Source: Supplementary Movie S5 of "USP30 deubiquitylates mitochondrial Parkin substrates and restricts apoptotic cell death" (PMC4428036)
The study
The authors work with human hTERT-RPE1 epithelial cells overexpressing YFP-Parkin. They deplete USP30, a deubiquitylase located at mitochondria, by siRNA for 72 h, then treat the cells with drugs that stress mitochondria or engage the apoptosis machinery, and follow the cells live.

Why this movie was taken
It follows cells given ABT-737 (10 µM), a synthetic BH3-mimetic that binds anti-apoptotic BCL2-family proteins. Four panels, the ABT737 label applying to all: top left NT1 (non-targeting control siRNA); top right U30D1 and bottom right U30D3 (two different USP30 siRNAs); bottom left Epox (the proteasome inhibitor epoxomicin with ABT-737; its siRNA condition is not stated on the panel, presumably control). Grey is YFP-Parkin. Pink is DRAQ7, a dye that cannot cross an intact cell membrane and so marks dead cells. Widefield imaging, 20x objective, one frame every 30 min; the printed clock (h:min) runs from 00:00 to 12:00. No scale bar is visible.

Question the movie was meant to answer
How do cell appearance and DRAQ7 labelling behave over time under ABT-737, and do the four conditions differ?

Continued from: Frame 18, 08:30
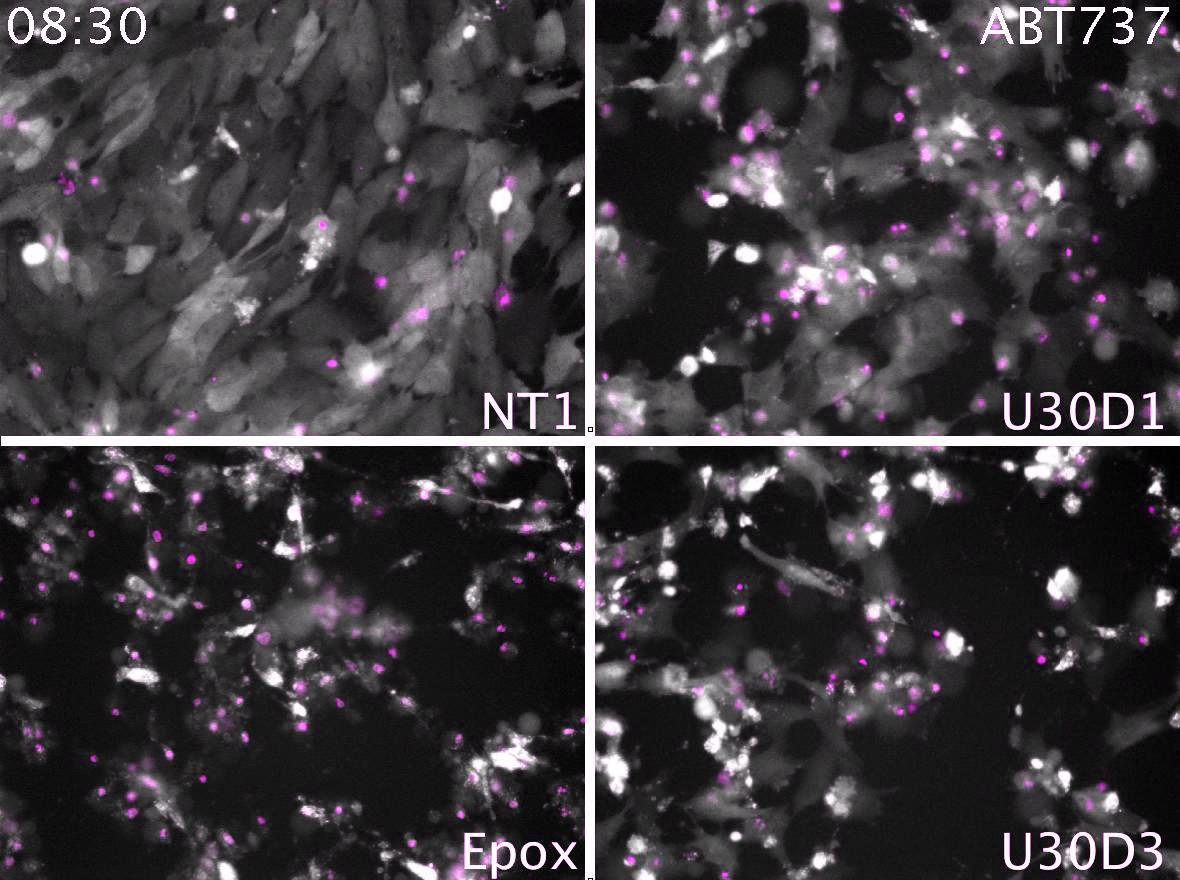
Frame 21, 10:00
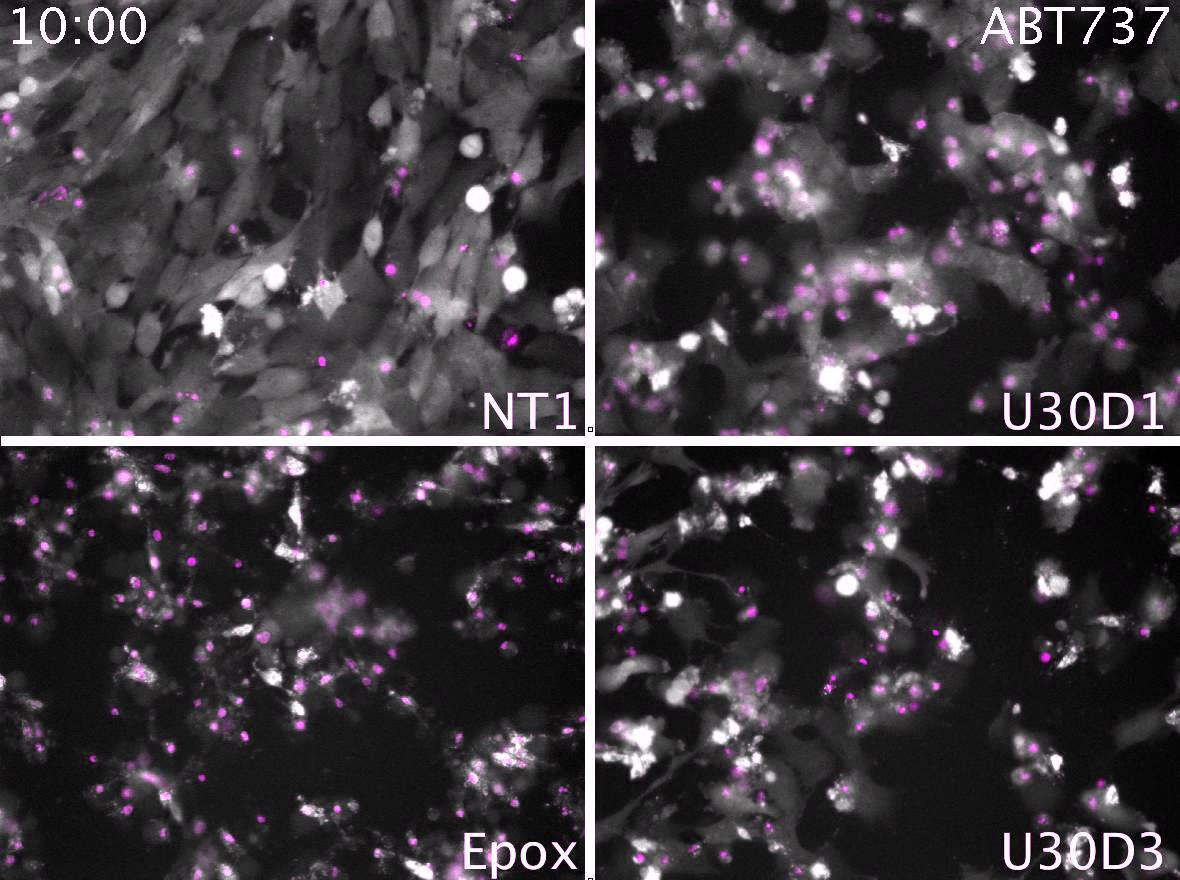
More of U30D1's flat survivors now appear to fail. By 09:00 a compact, blebbed body has appeared beside the upper gap where a spread cell lay, and by 10:00 only a ragged, tailed remnant is seen there. It excludes DRAQ7, so early resistance probably delayed death rather than preventing it, at least in this cell. Near the central cluster, another cell has rounded into a spiky body with a trailing fibre by 09:30, and two adjacent blebbing bodies occupy its place by 10:00. That could be apoptosis, but a rounded cell replaced by two could also be dividing. A large gap opens nearby while other flat cells still spread.

NT1 loosens: gaps appear between spindle cells, and two ragged, blebbed bodies and several smooth spheres are present by 10:00. The spheres may be mitotic; the right-hand one seen at 08:30 becomes a pair at 09:00 and then spindle-shaped cells, suggesting division and respreading.

In U30D3, the grainy spindle cell shortens gradually and is probably the smooth sphere seen by 10:00, slower than the usual collapse and not clearly apoptotic, while DRAQ7 elsewhere rises past sixty. Epox is nearing its plateau: DRAQ7 still creeps up, to almost a hundred and twenty nuclei, and some remnants lose YFP-Parkin, as expected when few living cells remain.

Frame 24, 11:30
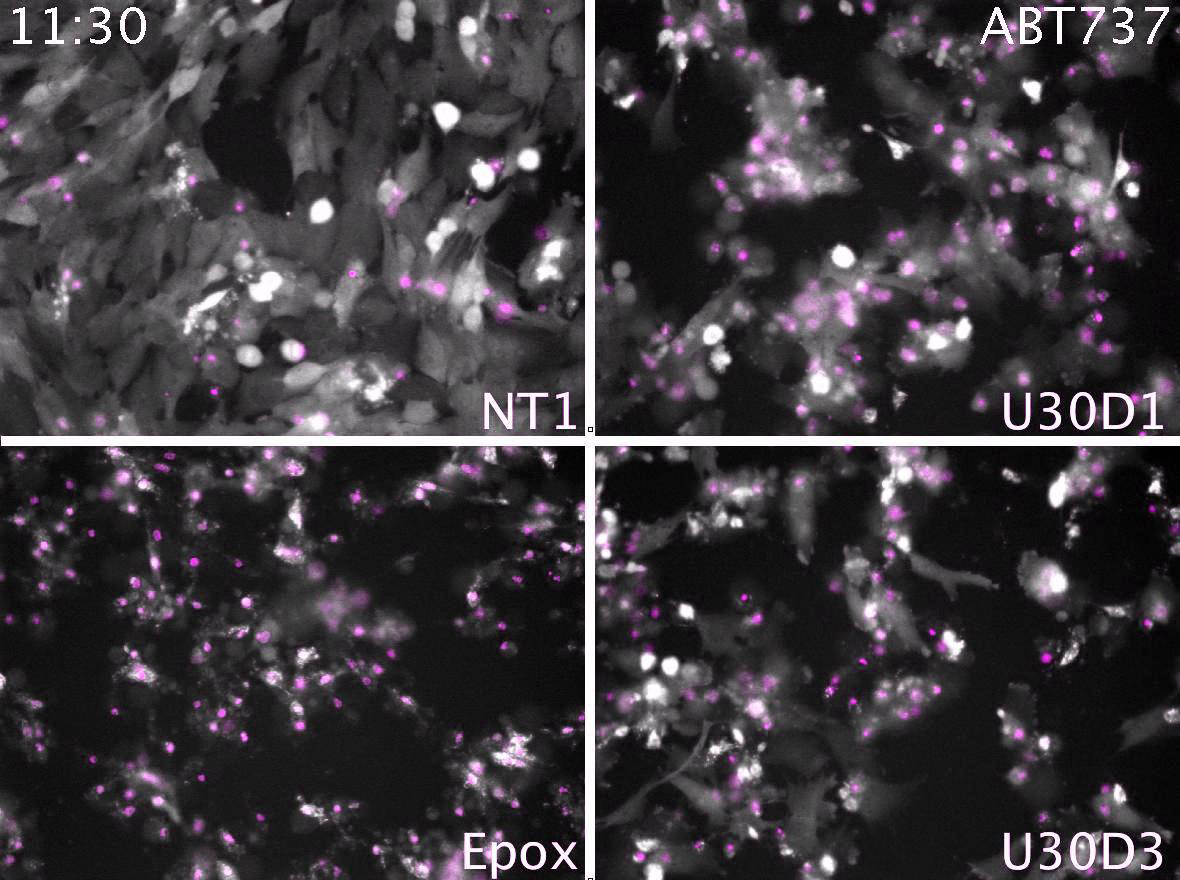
NT1 cells divide as well as die. Two smooth spheres seen at 10:00 have each become a close pair by 10:30, and another sphere present at 11:00 is a pair by 11:30, the pattern of mitosis and cytokinesis. More spheres round up by 11:30. Not every pair settles: one becomes a lobed, blebbing mass by 11:00 and another looks ragged by 11:30, so some daughters may die. Elsewhere one cell is a compact bright body by 11:00 and a granular remnant by 11:30; another blebs by 10:30 and becomes scattered fragments. DRAQ7 hardly rises, so this rounding does not show faster death. A large smooth-edged hole opens in the sheet between 10:30 and 11:00, probably as a flat cell retracts or dies, and neighbours have not closed it.

In U30D3, the smooth sphere seen at 10:00 flattens by 11:00, and two flat cells spread in its place by 11:30. It was probably mitotic, so some USP30-depleted cells still divide.

U30D1's central pair of blebbing bodies becomes two smooth spheres by 10:30 that later draw apart, which favours division without settling it. Flat cells withdraw from the central space, opening a wide gap, and a DRAQ7-negative sphere appears at its edge. Epox is essentially unchanged, its population already spent.

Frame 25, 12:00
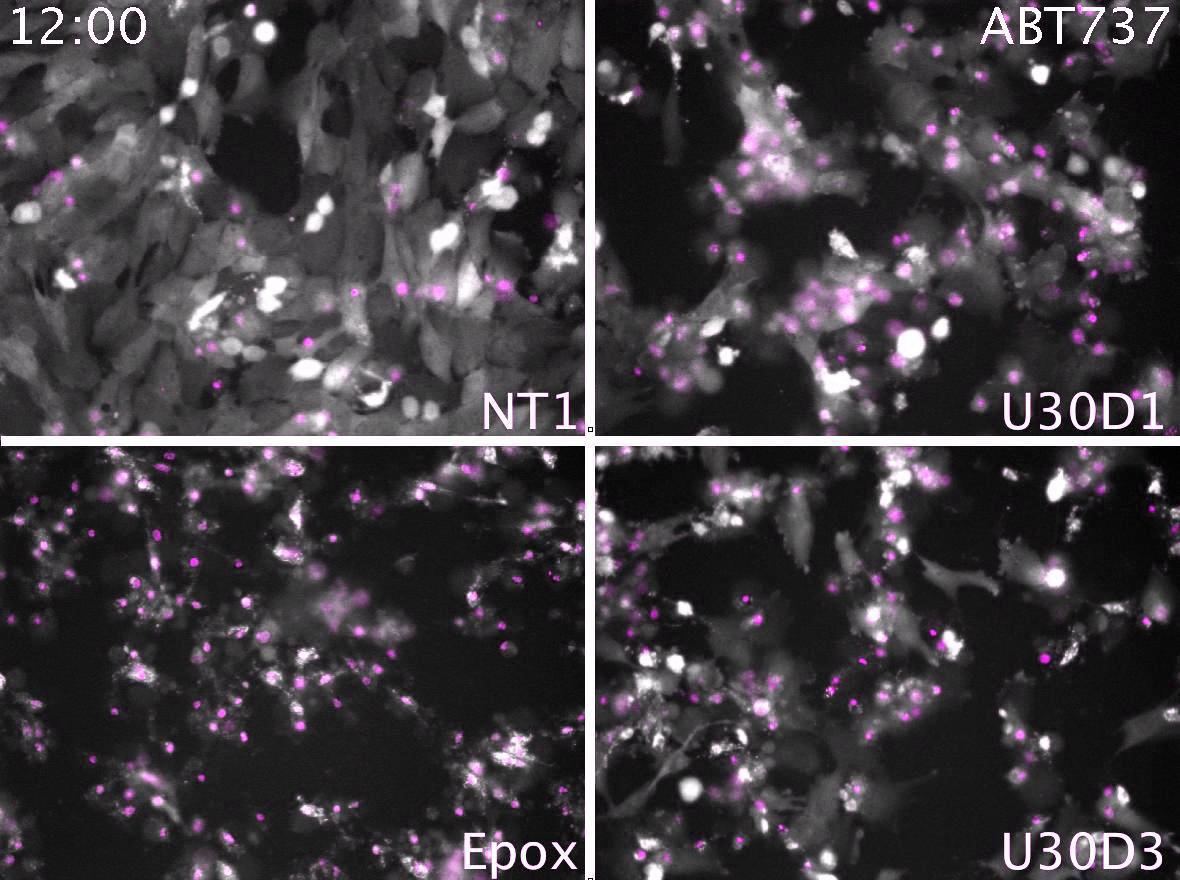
The control cells are still dividing at the end of the movie. In NT1, the smooth sphere beside the hole becomes two adjacent bodies, another sphere nearby has become two respreading cells, and two spheres near the lower cluster give way to a dimmer, adjacent pair and a spindle-shaped cell. ABT-737 therefore does not stop these cells completing mitosis. Death continues alongside: another NT1 cell appears as a compact, ragged body, and the large hole stays open.

A similar sphere in U30D1 instead becomes a shrunken, spiky body without DRAQ7. It probably entered apoptosis, perhaps during mitosis. In other cells MCL-1 is degraded during a prolonged mitosis (PMC6120658), but this cell was rounded for under an hour, so that link is a guess. Another large sphere appears nearby, its fate unknown. U30D3 keeps some flat survivors and gains a sphere; Epox is unchanged.

Over 12 hours, cells given either USP30 siRNA die earlier and in greater numbers than NT1 cells, and epoxomicin with ABT-737 kills most completely. This is consistent with USP30 restraining BAX/BAK-dependent death, but the movie shows neither BAX/BAK nor caspase activity, nor untreated knockdown cells, and U30D1 started out abnormal.

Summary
RPE1 cells survive while anti-apoptotic BCL2-family proteins restrain BAX and BAK. ABT-737 blocks several of these proteins but spares MCL-1 and A1. At 00:00, NT1, Epox and U30D3 cells form nearly confluent sheets, whereas U30D1 cells are already gappy and grainy. U30D1 cells begin shrinking and blebbing by 00:30 to 01:00, and U30D3 cells follow by 01:30 but enter over a longer period. This abrupt, blebbing collapse fits apoptosis, probably through BAX/BAK pores and caspases. Epox cells stay mostly flat until 02:00, then collapse widely by 03:00.

Membrane rupture comes later. DRAQ7-positive nuclei multiply in U30D1 from 04:00, in Epox from 05:30 and in U30D3 from 06:00, consistent with secondary necrosis. Epox overtakes U30D1 by 07:30 and nears a plateau by 10:00, its remnants mostly debris and small DRAQ7-positive nuclei. Both USP30-depleted populations keep some flat, motile cells at 12:00, though survivors continue to die. NT1 cells die slowly throughout; a hole opens by 11:00, but much of the sheet persists, and many of the cells that round up after 10:00 divide.

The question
The movie answers the descriptive question clearly: the conditions differ. By 04:30, NT1 remains a sheet, both USP30-depleted populations contain many rounded, blebbed cells, and Epox is heavily fragmented. DRAQ7 is already common in U30D1 but sparse in U30D3 and Epox, so it lags behind changes in cell appearance. By 06:30 it is widespread in all three. By 12:00 roughly 125 DRAQ7 spots are visible in Epox, 90 in U30D1, 75 in U30D3 and 30 in NT1, up from six in NT1, which keeps the most living cells.

It only partly answers why. Two siRNAs agreeing supports a USP30 effect. In a companion ABT-737 movie a third siRNA also kills early and U30D1 starts nearly confluent, but control cells there also die substantially by 12 hours, so USP30 loss may mainly bring death forward. U30D1 was abnormal at 00:00 here, as in the CCCP and ABT-263 movies, each condition has one field, and untreated knockdown, rescue and caspase-inhibited cells are missing.

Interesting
1. The three dying populations start at different times but take similar times to rupture. Half of the rise in bright, compact bodies comes at about 01:30 in U30D1, 03:00 in U30D3 and 03:15 in Epox; half of the DRAQ7 rise follows about four hours later in each (3.8 to 4.6 hours). USP30 loss or epoxomicin may therefore set when cells commit rather than how long dead cells stay sealed. Confidence is moderate, because these are population counts, some bright bodies are mitotic and focus varies. Single-cell tracking with a caspase reporter, then NINJ1 knockdown, would test this.

2. Some USP30-depleted cells resist for hours, and a U30D3 sphere at 10:00 is followed by two flat cells at 11:30, suggesting division. Uneven knockdown or higher MCL-1 could explain survival. Survival is clear; division is fairly likely. Staining survivors for USP30 and MCL-1, and adding a chromatin reporter, would test both.

3. Epox cells hold for about two hours, then collapse together, as if a death factor such as NOXA accumulates. A similar delay occurs with ABT-263 in a companion movie. The delay is clear, the mechanism a guess. Epoxomicin alone, NOXA knockdown and MCL-1 overexpression would test it.

